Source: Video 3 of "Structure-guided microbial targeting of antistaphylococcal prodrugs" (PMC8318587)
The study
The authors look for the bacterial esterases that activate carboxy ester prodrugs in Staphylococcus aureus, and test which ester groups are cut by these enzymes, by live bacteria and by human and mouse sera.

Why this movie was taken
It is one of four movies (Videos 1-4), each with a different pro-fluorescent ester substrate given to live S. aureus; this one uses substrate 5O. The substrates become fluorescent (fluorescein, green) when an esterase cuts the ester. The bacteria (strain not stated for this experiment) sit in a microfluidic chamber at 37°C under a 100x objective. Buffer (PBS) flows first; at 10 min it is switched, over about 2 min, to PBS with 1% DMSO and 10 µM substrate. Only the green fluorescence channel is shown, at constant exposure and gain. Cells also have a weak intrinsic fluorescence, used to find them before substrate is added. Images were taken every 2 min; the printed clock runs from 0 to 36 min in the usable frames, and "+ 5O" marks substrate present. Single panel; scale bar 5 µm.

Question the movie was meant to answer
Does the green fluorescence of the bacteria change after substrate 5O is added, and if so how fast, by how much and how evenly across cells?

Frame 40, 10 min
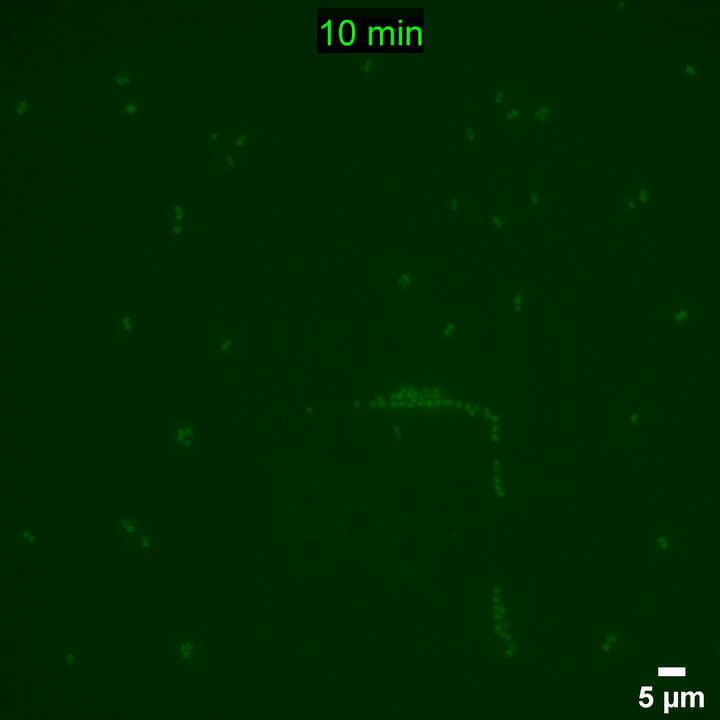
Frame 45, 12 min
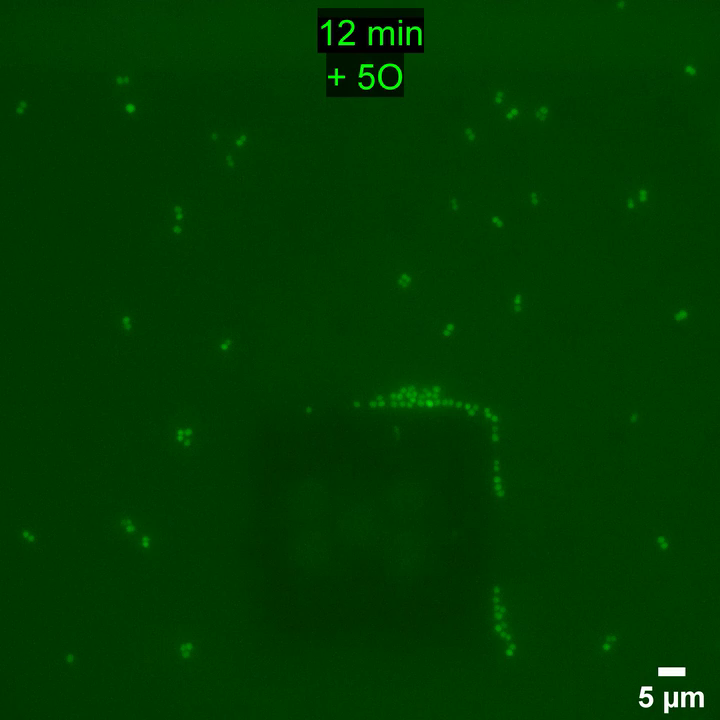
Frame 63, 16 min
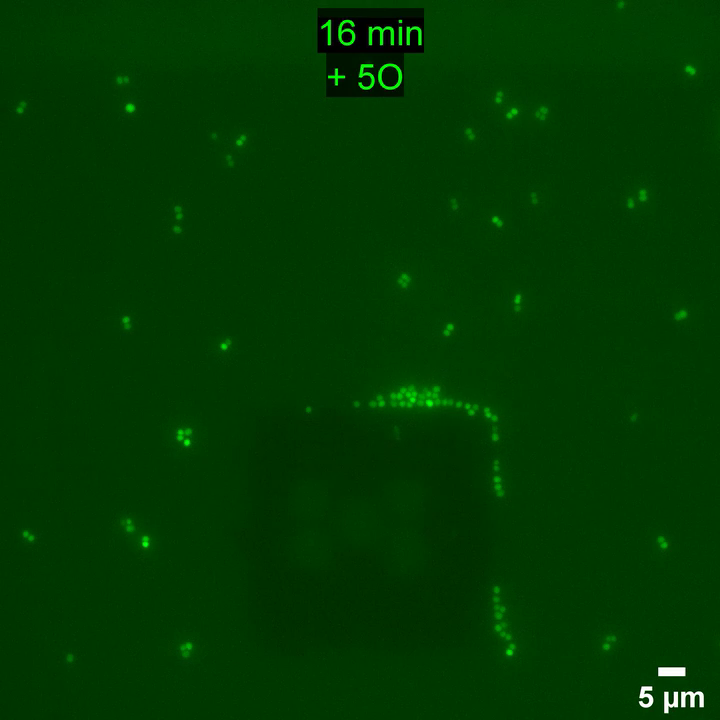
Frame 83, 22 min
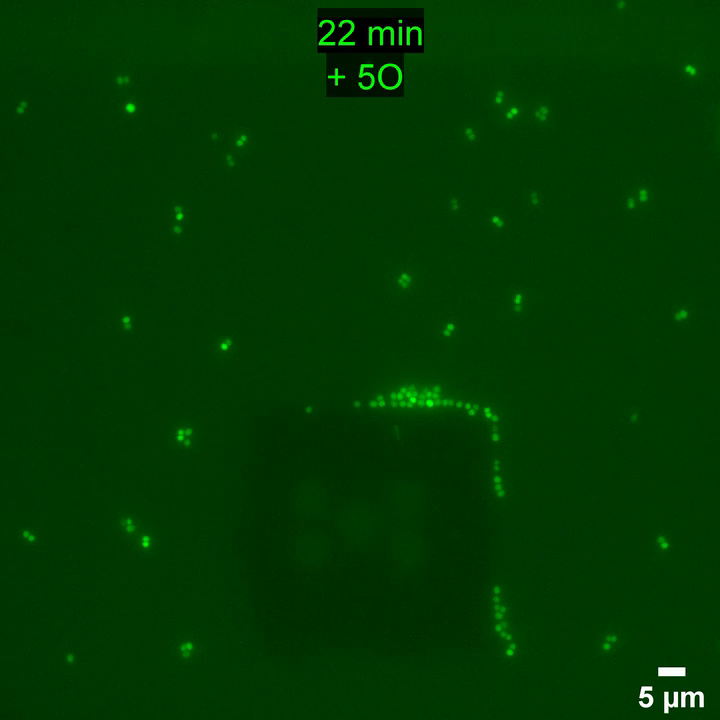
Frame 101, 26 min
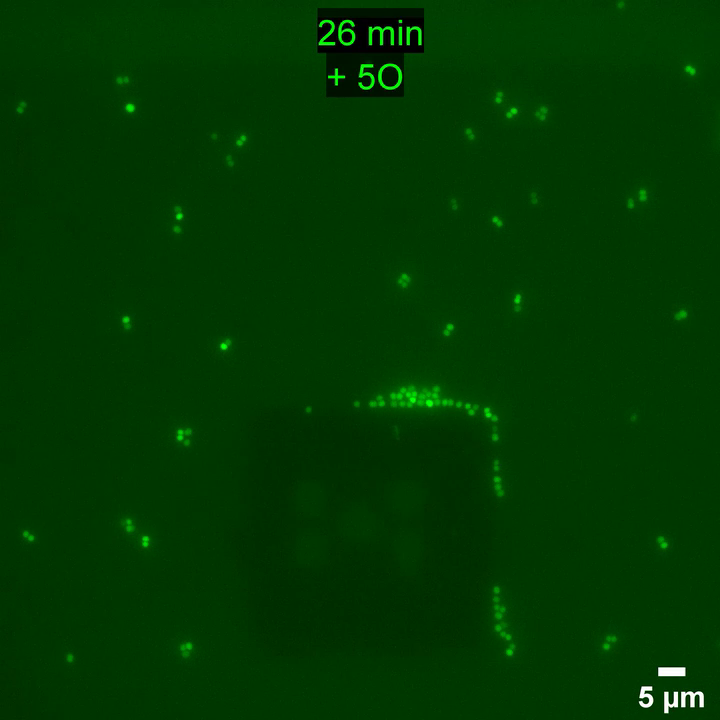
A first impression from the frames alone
Overshoot and collapse: a coccus becomes the brightest of its tetrad, then loses nearly all its gain within about 4 min and stays dim. Seen: it rises from among the dimmest to the brightest by 14-16 min, falls by 18-20 min and does not recover, while its attached sisters keep their signal and it stays in place. Inference: the loss belongs to this one cell, through abrupt membrane leakage, switched-on export or acidification. Fast accumulation followed by collapse could mean that dye, the acid released by ester cleavage or DMSO stressed the cell, or that it was permeable from the start and then failed. Bleaching and supply should have affected the sisters too.

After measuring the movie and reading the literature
One bacterium lights up, then abruptly dims
In one movie, 1 of 97 Staphylococcus cells became the brightest of its group of four after a light-up ester was added and then lost most of that glow within about four minutes; the cause was not tested, and the paper's own graph probably contains this spike without comment.

What could not be tested comes first: there is no permeability dye, pH reporter, phase image or regrowth for this cell, so the cause of its dimming is not shown.

Fluorescein esters light up bacteria because esterases free the dye inside the cell; the glow reflects entry, cutting, loss and internal pH. In Video 3, one coccus of a tetrad left of the block departs from the general quick rise and slow plateau.

The observation holds, for 1 cell of 97 in one movie. At 12 min this coccus is the dimmest of its four; at 16 min it is the brightest, and by 20 min it has lost about 73% of its gain over the pre-substrate level. The fall has a time constant near 1.6 min and ends at a steady level about twice the starting one. Position and width are stable and it is not clipped. Two sisters keep their glow; the third slowly loses about a quarter after 24 min.

Two of 97 objects lose more than 30% in 4 min, this one included. Falls above 20% occur in nine, but dim cells before substrate already vary by up to 27%, so I rest nothing on them. Of the 15 brightest cells at 16 min, 11 do not dim, which argues against bleaching; four do, so bright cells fare somewhat worse than average. In 3C no resident object falls this way, although half reach saturation. 1O is clipped and 9C never lights up, so neither can test it.

That the loss belongs to one cell is supported. Leakage is the leading guess (about 50%), ahead of efflux or reduced entry (about 28%) and acidification (about 14%). The lasting residual glow speaks against an emptied cell. Damage by dye, acid, formaldehyde or DMSO is untested.

The paper calls activation remarkably homogeneous and I found no mention of overshoot. Its 5O graph has a top faint trace that peaks at 16 min and plunges by 18. One of five detection settings gives this coccus as its own object with the same time course; at that setting another object should be slightly brighter, which the graph does not show. I judge the match about 75% likely. The same figure shows the 1O population overshooting.

Abrupt loss of an esterase-made dye from single, intact-looking bacteria is already reported, as lysis, in C. glutamicum (PMC4625966). What remains new is one further example in S. aureus within minutes of substrate. Propidium or a pH co-stain with faster imaging would decide the cause.

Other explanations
1) Switched-on efflux or a fall in substrate entry, returning the cell to a steady level: about 28%. For: stable plateau typical of dim cells; the 1O population overshoots and settles in Figure 3; other cells show smaller excursions (468,496; 326,127). Against: it is the largest and fastest fall of 97 objects. No efflux test possible.
2) Acidification dimming fluorescein: about 14%. No pH readout; cannot be separated from leakage.
3) Bleaching: under 2%. Of the 15 brightest cells at 16 min, 11 are as bright or brighter at 36 min (median ratio 1.12). Against my reading, 4 of 15 are dimmer (0.39, 0.66, 0.74, 0.85), one of them this coccus, and the all-cell median is 1.19, so bright cells do somewhat worse than average; regression to the mean could give this.
4) Focus, movement, replacement or splicing: about 3%; position and width constant, sisters sharp.
5) A bright particle briefly stuck on the cell: about 3%; the peak is centred on the coccus with the cell's width.
Toxicity of dye, acid, formaldehyde or DMSO as a cause is untested.

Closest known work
Nearest: PMC4625966 (passages opened): calcein-AM perfused over C. glutamicum in microfluidics. Same: live single-cell ester conversion; 'lysing cells lost fluorescence spontaneously' while apparently intact; active efflux; cell variation. Differs: species, calcein rather than fluorescein, growing or starved cells over hours. What is left as new: one S. aureus cell, fluorescein from substrate 5O, with a rise and fall within 10 min of substrate. PMC3075257 (passages opened): fluorescein is pumped out and leaks from permeabilised E. coli; endpoint signal, no collapse in a single cell. PMC13628624 (passages opened): S. aureus single-cell permeabilisation timed by propidium entry under photodynamic treatment, not dye loss. PMC11292251 (abstract seen; word search of the paper found no match): peptide-induced calcein leakage from single E. coli. PMC8318587 (source, opened): probably plots the spike, does not discuss it.

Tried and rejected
Bleaching, clipping, drift, defocus and repeated frames tested and rejected as the cause. Field-wide disturbance rejected: 2 of 97 objects drop more than 15% from 16 to 18 min and 1 of 97 from 18 to 20. 'The brightest cells collapse' is not general: 11 of 15 do not dim. Step changes correlate only between touching objects (0.24 at 5-7 px, about zero beyond 9 px), which optical overlap can give, so no sister coupling is claimed. The 3C faller is a newly arrived object. The 9C drop count is invalid as a control. A first run of the detection emulation failed and was rerun.

